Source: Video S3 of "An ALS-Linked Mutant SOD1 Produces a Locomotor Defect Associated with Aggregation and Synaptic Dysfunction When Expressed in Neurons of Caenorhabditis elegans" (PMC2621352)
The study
The authors make transgenic C. elegans that produce human SOD1, an enzyme linked to inherited ALS, in their neurons from the pan-neuronal snb-1 promoter. They compare worms carrying normal human SOD1 (WTSOD) with worms carrying the ALS-associated mutant G85R, looking at movement, protein state and neurons.

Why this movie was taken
It is the WTSOD control of a pair; the companion movie shows a G85R worm. One hermaphrodite at the L4 larval stage was put into M9 buffer (a liquid) and video-recorded in a thrashing assay, in which body bends are counted. By its name the SOD1 here is the version without a YFP tag. The view is a single panel of the whole animal, apparently in transmitted light; no fluorescent marker is shown and the paper gives no meaning to the yellow colour. In the paper's counts, worms had 1 min to adapt at 20°C and were scored for 1 min; whether this clip follows that timing is not stated. Frame interval and scale are not given.

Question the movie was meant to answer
How does a worm with normal human SOD1 in its neurons move in liquid, and how often and how strongly does its body bend?

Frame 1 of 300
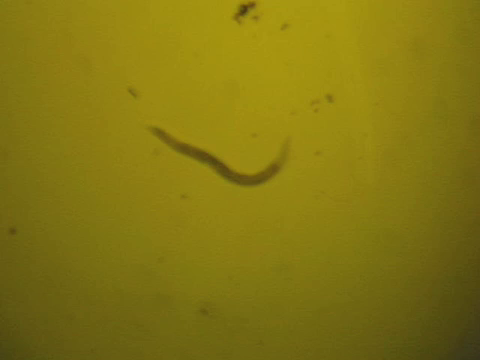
An L4 worm in liquid swims by throwing its body into alternating dorsal and ventral bends, and this one is already caught in a pronounced bend. One half is curved into a deep arc while the other is much straighter, with a slight opposite curve. Muscle on the inside of the arc is presumably shortened and the opposing muscle stretched. The pale end beyond the dark, granule-rich intestine is probably the head, with its clear pharynx. It is fainter and less sharp than the midbody, probably because it lacks gut granules and lies partly out of focus; movement during the exposure could add to this.

In C. elegans generally, cholinergic motor neurons excite body-wall muscle on one side while GABAergic neurons relax the other side. Stretch feedback helps pass each bend along the body (PMC5780042). In thin buffer, resistance is low, so bends become faster and longer in wavelength than when crawling (PMC4277086).

Thrashing therefore tests the whole chain from neurons through synapses to muscle. Here the neurons make normal human SOD1 from the snb-1 promoter, so the worm shows whether the human enzyme itself leaves that chain working, the baseline for judging G85R. One posture shows that the body can bend strongly; rate, alternation and endurance need later frames.

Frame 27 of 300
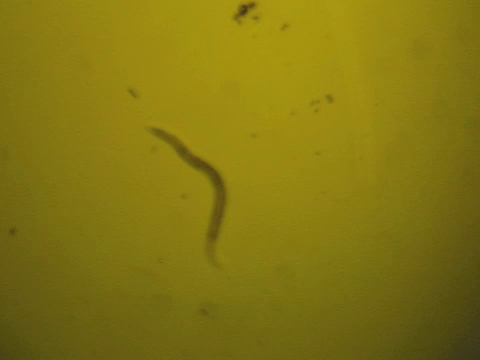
The worm is thrashing vigorously: its head and anterior body switch sides five times in this interval, about two and a half cycles of roughly ten frames each. The single bend seen earlier was therefore part of a sustained alternating rhythm. As the midbody bends one way, the pale tip already curls the other way, as it does now, and each bend appears near that end first and at midbody about three frames later. This head-to-tail order supports calling the pale end the head.

Motor neurons are probably driving dorsal and ventral muscle in turn, with each bend handed backward, so normal human SOD1 has not abolished this coordination. The delay implies a wave somewhat longer than the body, as is usual for C. elegans swimming in thin liquid (PMC4277086).

The tail tip, however, barely moves and the worm makes no headway. It is probably stuck to the substrate, although weak posterior bending could contribute. The straight rear half may therefore reflect tethering.

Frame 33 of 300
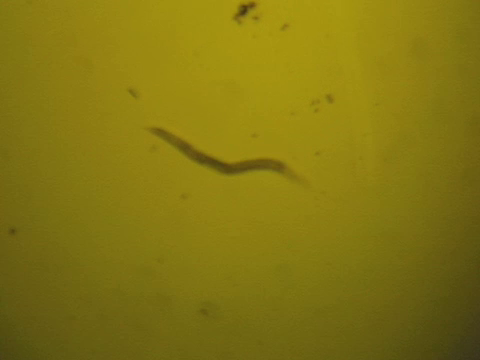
The worm completes slightly more than half a thrashing cycle, and its bend travels backward from the head. The head first curls to one side, then the anterior body follows into a deep hook whose apex moves back to midbody. Before that bend has relaxed, the head swings out and curls the opposite way. The body passes through the rough mirror image of its earlier S-shape and is now a little beyond it. So one half-cycle takes about five frames here, though the unknown frame interval still prevents a rate per second.

Anterior motor neurons are probably switching muscle sides while midbody muscle is still holding the previous bend, as expected if stretch feedback delays each segment behind the one ahead. The hook turns the front of the body through more than 110°, and the previous bends to the other side were similarly strong, so dorsal and ventral drive both seem to work in this WTSOD worm.

The bend fades in the rear half, and the tail stays put. That fits tethering, but weaker posterior muscle drive cannot be excluded.

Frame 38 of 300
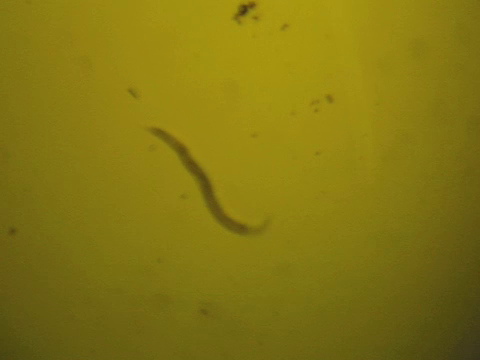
The worm completes the opposite half of the thrash, so both body-wall muscle sides have now taken their turn in one continuous cycle. The head swings across quickly at first and the anterior body follows into a hook. The head then slows near the turning point and curls back the other way while the midbody still holds the hook. By now that new curl has spread into the anterior body, and the old bend has flattened and moved rearward.

This stroke takes about four frames against five for the last one, and it turns the front of the body through about 90° rather than about 115°. The whole cycle lasts nine to ten frames. The two sides are thus similar but not identical, and the shorter stroke is also the shallower one. Head and anterior motor circuits are probably starting each switch, with segments behind following at a lag.

The old bend does enter the rear half, though shallowly, and that half pivots about the nearly fixed tail tip. This strengthens the case for tethering, although the fluid and the swinging front could be bending the rear passively.

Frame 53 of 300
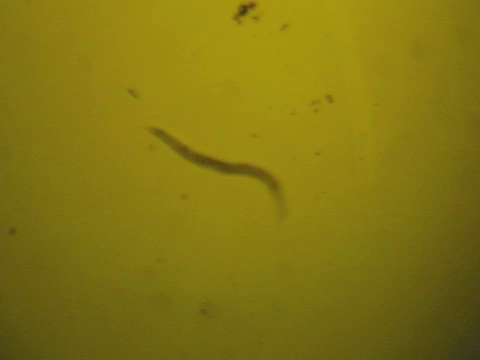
The worm runs through about one and a half more thrashing cycles, and its motor system repeats nearly the same movement each time. The head curls to one side, the anterior body follows into a deep hook, the head whips across into the opposite arc, and about ten frames after the start the worm is back in almost the same S-shape. The hook then returns on schedule, and the head is now swinging across again, slightly further through its stroke than one cycle earlier.

This cycle matches the nine to ten frames measured before, so the rhythm is steady and shows no pause or fatigue so far. Both sides now bend through well over 100°, so the shallower stroke of the last cycle was not a lasting weakness. Motor neurons are probably releasing and replenishing transmitter fast enough to switch both muscle sides on every cycle, which argues against a gross synaptic deficit with normal human SOD1. A mild slowing would need a nontransgenic worm for comparison.

The tail tip is still anchored while the rear half pivots, so tethering remains the likelier reason for its shallow bends.

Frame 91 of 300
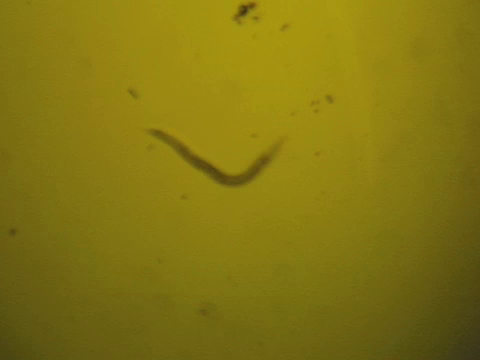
The worm keeps thrashing at full depth, so its motor circuits are sustaining the rhythm rather than tiring. The anterior body switches sides seven times in these 38 frames, with no skipped beat. The cycle starts at about nine frames and lengthens to about eleven. As it lengthens the bends deepen, from about 95–110° to about 125–135° on both sides, so the circuit is spending longer on larger bends rather than slowing weakly.

In a late hook the head already bends out of the main curve while the midbody holds it, and now the front of the body is almost straight while the bend's apex has moved back toward midbody. This is the expected lag from front to back, probably set by anterior circuits leading and stretch-sensitive motor neurons following.

The tail tip remains fixed. Normal human SOD1 therefore leaves repeated muscle switching intact, but tethering still limits what can be concluded about posterior drive.

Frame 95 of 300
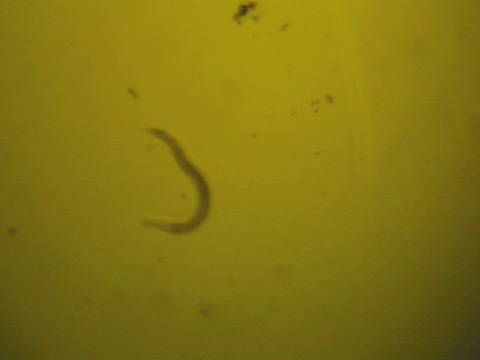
The worm throws most of one deep stroke to the other side, and its motor system switches muscle sides from front to back. The head swings across first and bends the new way while midbody muscle still holds the old bend. That bend then flattens rearward as the new curve takes over the anterior body and deepens into a hook of about 135° reaching midbody. Anterior motor neurons are therefore probably changing sides before those behind, with GABAergic relaxation of the previously shortened muscle helping the hook form so quickly; in other work, worms lacking GABA transmission swim at lower frequency (PMC7986531).

The head sweeps fast, then slows as the hook nears full depth, probably close to the next switch, though it has not yet turned back. It also sharpens as it slows, so motion accounts for part of its smear.

Four frames for most of a stroke fits the four to six frames per half-cycle measured so far, so normal human SOD1 still shows no clear slowing. The rear half swings toward the hook's side about the fixed tail tip, perhaps partly pulled by the front.

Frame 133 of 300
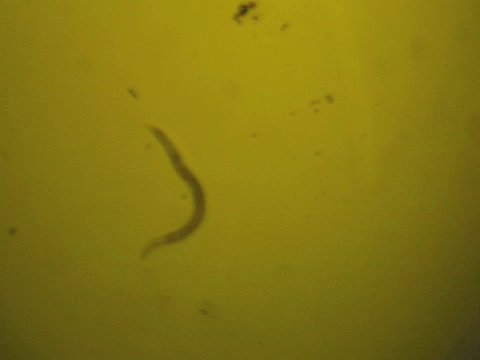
The worm still thrashes from side to side, but its motor circuits slow clearly for several strokes. Three successive half-cycles last about seven frames instead of the usual four to six, and the cycle stretches from about ten to between fourteen and fifteen frames. The extra time is spent partly near the turning points, where the head almost stops for two to three frames before swinging back.

The slow strokes are not weak: the front of the body bends through about 120–140° to both sides, as deep as before. Failing muscle would be expected to bend less, so a brief change in the timing of the switch is more likely than fatigue. The latest head reversal comes after only four to five frames, so the slow spell may already be ending. Now the head tip has begun to curl back while the midbody holds its hook, so the front circuits still lead each switch.

The tail tip remains anchored, but since early in this interval the rear half has pivoted about a new mean angle, some 15–20° toward one side. Normal human SOD1 leaves coordination intact, although this clip alone cannot show why the rhythm slowed.

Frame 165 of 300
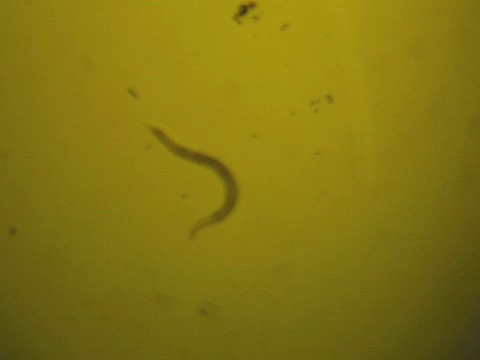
The worm's motor circuits recover their usual rhythm after the slow spell. The first stroke is still slow, about seven frames, and bends the front of the body through more than 150°, the deepest so far. Cycles then shorten from about twelve or thirteen frames to eleven and to just under ten. This reversible slowing, with no loss of bend depth, argues against progressive fatigue and suggests a temporary shift in when the circuit switches sides.

The head and anterior body alternate sides throughout, and now the head tip is curling back while the midbody holds its hook. Because the slow stroke is also the deepest and the later, quicker ones are shallower, stroke length and bend depth seem to change together.

The rear half carries a clear curve opposite the midbody hook, though far weaker than it. Posterior muscle may therefore be joining the backward-travelling wave, which weakens the case for absent posterior drive with normal human SOD1. Passive bending against the still-fixed tail tip could contribute, however.

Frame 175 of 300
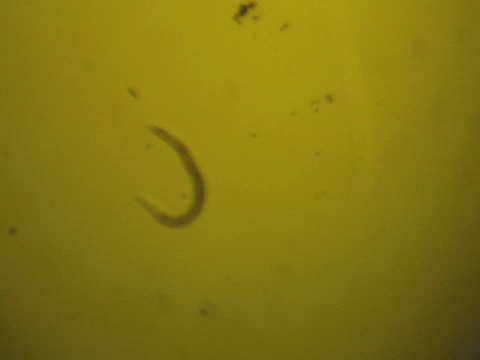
The worm completes nearly one full thrash in ten frames, so its motor circuits are holding a pace of about ten to eleven frames per cycle. The head whips across first while midbody muscle still holds the old hook. It builds a bend to the other side and swings back into a very deep hook that brings the head around to face the rear half.

The two strokes are unequal mainly at midbody. The first bend lasts a normal half-cycle and is strong in the anterior body, but at midbody it is only about 60% as sharp as the hook that replaces it. The same side has mostly been the shallower one at midbody in recent cycles, so this is unlikely to be an early switch. Uneven dorsal and ventral drive there, or a bias imposed by the anchored tail, could explain it.

The rear half, previously curved opposite the hook, now curves with it, so the whole body forms a C that turns through about 190° from tail to head. The preceding hook probably arrived there as the intervening bend died out, but passive bending against the fixed tail tip remains possible.

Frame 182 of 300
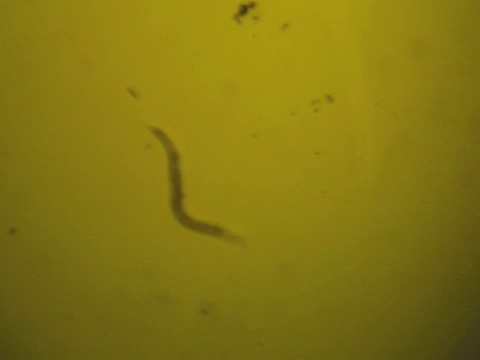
The motor circuits switch muscle sides again from the front. The head tip flicks out of the deep hook while the midbody still holds it, then the head whips across and builds a bend on the other side. The head is now turning back again, about six frames after its last reversal, while the new bend's apex shifts rearward toward midbody.

This bend is shallower than the hook it replaced, about 115° against 145°, and it is on the side that was shallower in the previous cycle. Its stroke lasted a normal half-cycle, and the anterior body bends nearly as sharply as usual, so most of the difference again lies at midbody. Uneven dorsal and ventral drive there, or a bias from the fixed tail tip, is the likely cause; these frames cannot separate the two.

The old bend flattens as it shifts from midbody into the rear quarter, where it makes the strongest rear curve so far, so the wave travels most of the body with normal human SOD1. Posterior muscle probably helps carry it, though passive bending against the anchored tip could contribute.

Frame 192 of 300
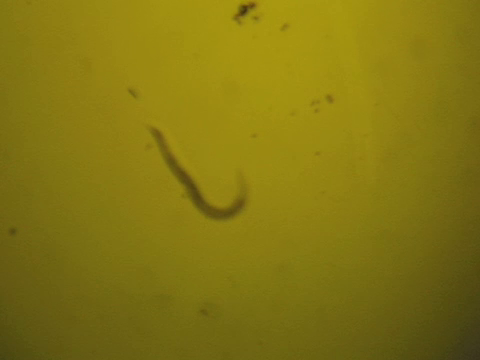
The worm bends its front half deeply to both sides within one thrash, about 150° each way, so the anterior muscles on both sides can still be fully driven. At midbody the two sides remain unequal: the bend on the previously weaker side is only about two-thirds as sharp as the other. The asymmetry is therefore local to midbody and has not gone away. It could come from uneven motor drive or from the pull of the anchored tail.

From the shallow bend, the head whips across and builds a deep hook. Its tip then curls back while the midbody still holds that hook, about five frames after the previous reversal. As the head crosses again, the old bend flattens and a new hook deepens in the anterior body on the opposite side. Anterior motor neurons are probably switching first, with muscle behind following and GABAergic relaxation helping release the old bend.

The head has not yet turned back, more than ten frames after its last reversal on this side, so this deep cycle is running slightly long. The rear half straightens and mainly pivots, so posterior drive remains unresolved.

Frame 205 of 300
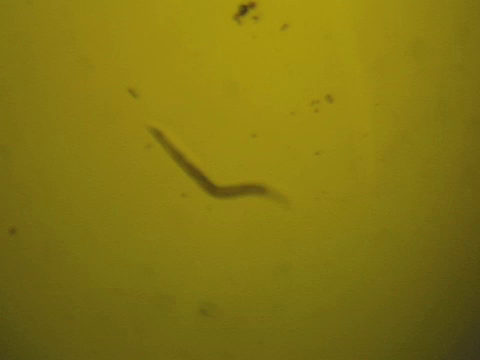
The motor circuits run through just over one full thrash at the usual pace, with no slowing two-thirds of the way through the clip. The hook opens from the front as the head sweeps across. A deep bend to the opposite side then forms, and the head tip curls back while the midbody still holds that bend. Eleven frames after the start, a nearly identical hook has returned. The worm is now releasing it, slightly further along than at the matching point of the last cycle, so the period is about ten to eleven frames.

The head tip already bends the new way while midbody muscle remains sharply flexed, again consistent with anterior motor neurons switching first and those behind following.

The rear half varies: the first hook leaves a shallow curve there as it fades, but the next bend largely straightens out after midbody. Posterior drive may differ between strokes, or the fixed tail tip may damp it. Either way, normal human SOD1 leaves front-half alternation strong.

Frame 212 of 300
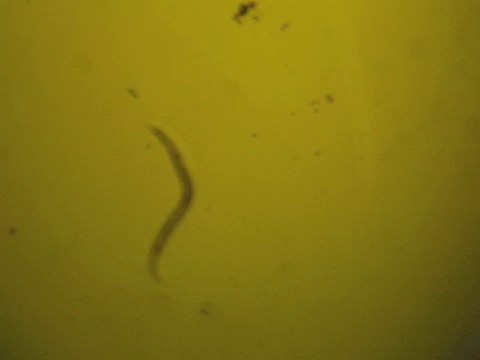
The worm switches muscle sides once and begins the next switch, holding its usual pace. The head sweeps across fast while midbody muscle still holds the old bend. Within about four frames the new bend grows from the anterior body into a deep hook, its apex moving back toward midbody. The head then almost stops for about a frame with its tip already curled the other way, which probably marks the handover between opposing anterior muscles, perhaps triggered by stretch at full bend.

The hook then opens within two frames. Active shortening on the opposite side probably drives this, with GABAergic relaxation of the old side and elastic recoil of the pressurized body and cuticle helping.

As the front opens, the rear half changes from nearly straight to a gentle curve continuous with the midbody bend. This supports a wave reaching posterior segments in this WTSOD worm, though the fixed tail tip could still shape that curve passively.

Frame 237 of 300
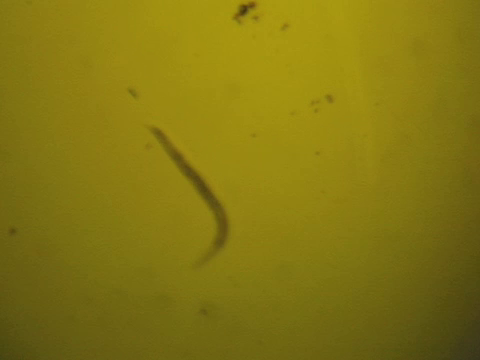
The motor circuits complete about two and a half thrashing cycles of nine to ten frames each, at least as fast as before, so fatigue is still not apparent late in the clip. A deep hook with its head tip just curling back returns in nearly the same shape after nine frames. Such a small shortening falls within the beat-to-beat variation already seen.

The two sides are clearly unequal now. The hooks to one side turn the front of the body through about 140–145°, whereas the bends between them reach only about 90–110°. Most of the difference is at midbody, where the weaker side bends about a third as sharply as the other in the first two of these cycles and then partly recovers. This is the side that has mostly been shallower at midbody before, so dorsal and ventral drive may be uneven there, or the anchored tail may favour one direction.

Now the smeared head has crossed again and a new hook is forming in the anterior body, with the rear almost straight. Anterior muscle has probably contracted before that behind it. Normal human SOD1 still permits rapid switching, but the fixed tail tip leaves midbody balance and posterior drive unresolved.

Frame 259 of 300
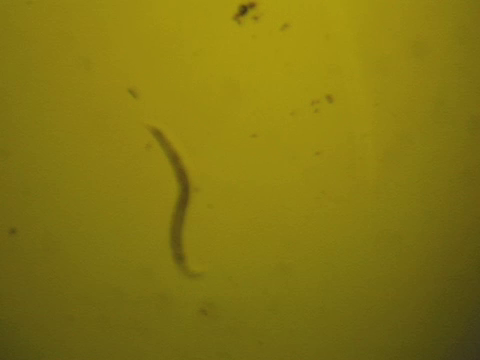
The motor circuits run through about two and a third more thrashes, slightly faster than at the start. The smeared-head hook returns after eighteen frames, as does the S-shape four frames later, now with its older bend shifted further back. That fits two cycles of about nine frames, against nine to eleven for most of the clip. The quickening suggested last time therefore persists, which argues against fatigue over this recording.

The quick strokes are also shallow, about 95–115° at the front, and the bend deepens again to about 130° in the last, slightly longer hook. A small rise in rhythm drive could shorten strokes before they fill out, or an earlier switch could simply leave less time to bend.

Within each half-cycle the head still leads: its tip curls to the new side while midbody muscle holds the old bend. The latest hook moved from the anterior body to just behind midbody within four frames, and an earlier bend to the other side left a faint rear curve. In this WTSOD worm, waves from both sides thus reach posterior segments, though the fixed tail tip and fluid drag could shape those shallow curves passively.

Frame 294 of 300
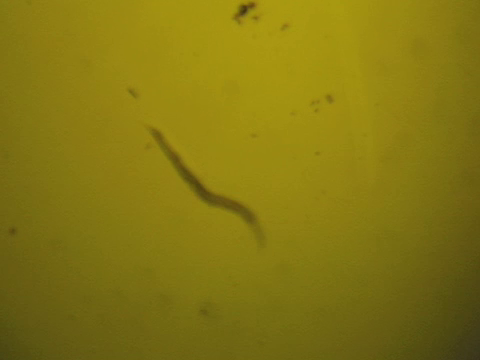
The motor circuits complete about three and a half more thrashes, still switching muscle sides near the end of the clip. The first full hook is held: the head almost stops for about four frames while the midbody stays sharply bent, which stretches that cycle to about eleven frames. The next cycles take only nine to ten. So the recent quick pace was interrupted by one lingering stroke rather than lost, most likely beat-to-beat variation in when the circuit triggers a switch.

Bends to opposite sides come about five frames apart, at about 105–130° along the front. Midbody again bends about half as sharply to one side as to the other. In the last two strokes the head tip curls back in turn while the midbody holds the older bend, so anterior circuits still lead on both sides.

Normal human SOD1 thus leaves strong, coordinated thrashing with no visible fatigue in this worm. The rear half curves in some strokes and is almost straight now; with the tail tip fixed, posterior drive remains unresolved.

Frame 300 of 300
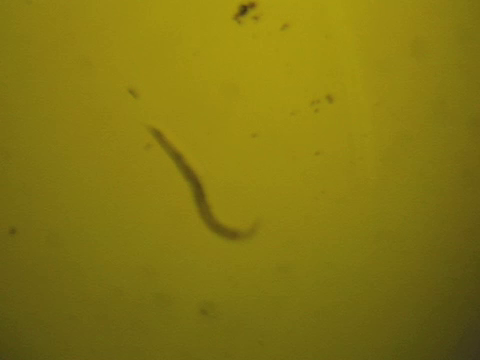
The motor circuits end the clip with one more switch of muscle sides, as ordered as at the start. The anterior body folds into a deep hook within two frames. The head then nearly stops for a frame as its tip curls back, probably the handover between opposing anterior muscles. The hook opens quickly from the front while midbody muscle still holds its bend, and a new hook is now forming on the other side. The body comes close to the mirror image of its starting S-shape in four to five frames, so the usual cycle of nine to ten frames holds.

The old bend flattens just behind midbody and the rear half stays nearly straight, pivoting on the fixed tail tip, so posterior drive remains untested. Over the whole clip the anterior body has switched sides 58 times, about 29 full thrashes, with no visible fatigue. Neuronal normal human SOD1 is thus compatible with vigorous alternation in this worm, but a subtle effect would need nontransgenic controls and more animals.

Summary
An L4 worm swims by alternately shortening dorsal and ventral body-wall muscle. In C. elegans generally, cholinergic neurons excite one side while GABAergic neurons relax the other, and stretch feedback helps pass bends backward (PMC5780042).

Here every bend starts at the head and reaches midbody about three frames later, implying a wave somewhat longer than the body, as expected for swimming (PMC4277086). The head tip turns to the new side while midbody muscle still holds the old bend. The anterior body switches sides 58 times in 300 frames, about 29 full cycles, with no missed beat. Most cycles last nine to eleven frames (median ten). The rhythm slows to 12–15 frames per cycle around frames 102–147, without losing depth, then recovers; it is quickest, just under nine frames, around 235–253. A single hook lingers at 266–269.

Strokes bend the front of the body through about 85–155°, about 120° on average, and longer strokes bend further. The two sides are nearly matched in the anterior body but not at midbody, where one side bends more sharply for most of the clip, increasingly so later. The wave fades just behind midbody. The tail tip stays fixed throughout, probably stuck, while the rear half pivots and bends only shallowly.

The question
The movie answers this well in frames, but not in seconds. This worm, with normal human SOD1 in its neurons, thrashes continuously and bends strongly to both sides, about 29 cycles (58 side-to-side bends) in 300 frames, without fatigue. Frames 27–38 and 205–212 show the alternation best. The deepest front hook is at 209, the most curled whole body is the C at 175, and frames 294–300 show the rhythm persisting.

A rate per minute cannot be given without the frame interval. Tethering probably alters the rear half and perhaps the midbody balance. The companion G85R worm looks very different: it stays folded in S-shapes and coils that change little over ten or more frames, though the two frame intervals may differ. With one worm each and no nontransgenic animal, the WTSOD movie shows that normal SOD1 is compatible with vigorous swimming, not that it is harmless.

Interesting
1. Stroke duration and bend depth rise together: the slow strokes at 119–139 are deep, the quick ones at 238–247 shallow. The correlation is clear; the cause is not. The front may sweep at a similar speed and simply switch later or earlier. A model in which bending thresholds trigger each switch exists (PMC8560089), but the wide range of depths here argues against one fixed bending angle. Briefly inhibiting head muscle at set phases would test how the switch is timed.

2. Rear bends are shallow and variable: nearly absent in some strokes, but part of a whole-body C at frame 175. The fixed tail could damp them, or posterior drive could be weaker. Other work shows that posterior circuits can generate their own rhythm when uncoupled from the front (PMC5780042); no separate rear rhythm is evident here. I favour tethering, with moderate confidence. Curvature maps of free and deliberately tail-held worms, with and without the transgene, would separate these.

3. Around frames 91–102 the rear half turns about 15–20° on the tail and mostly stays there, toward the side that bends more sharply at midbody. A slipping attachment could bias midbody bending; alternatively, uneven dorsal and ventral drive could turn the body. Some midbody asymmetry precedes the turn, so the order does not settle it. Confidence in the asymmetry is good, in its cause low. Tracking many untethered worms, with the vulval side identified, would test it.

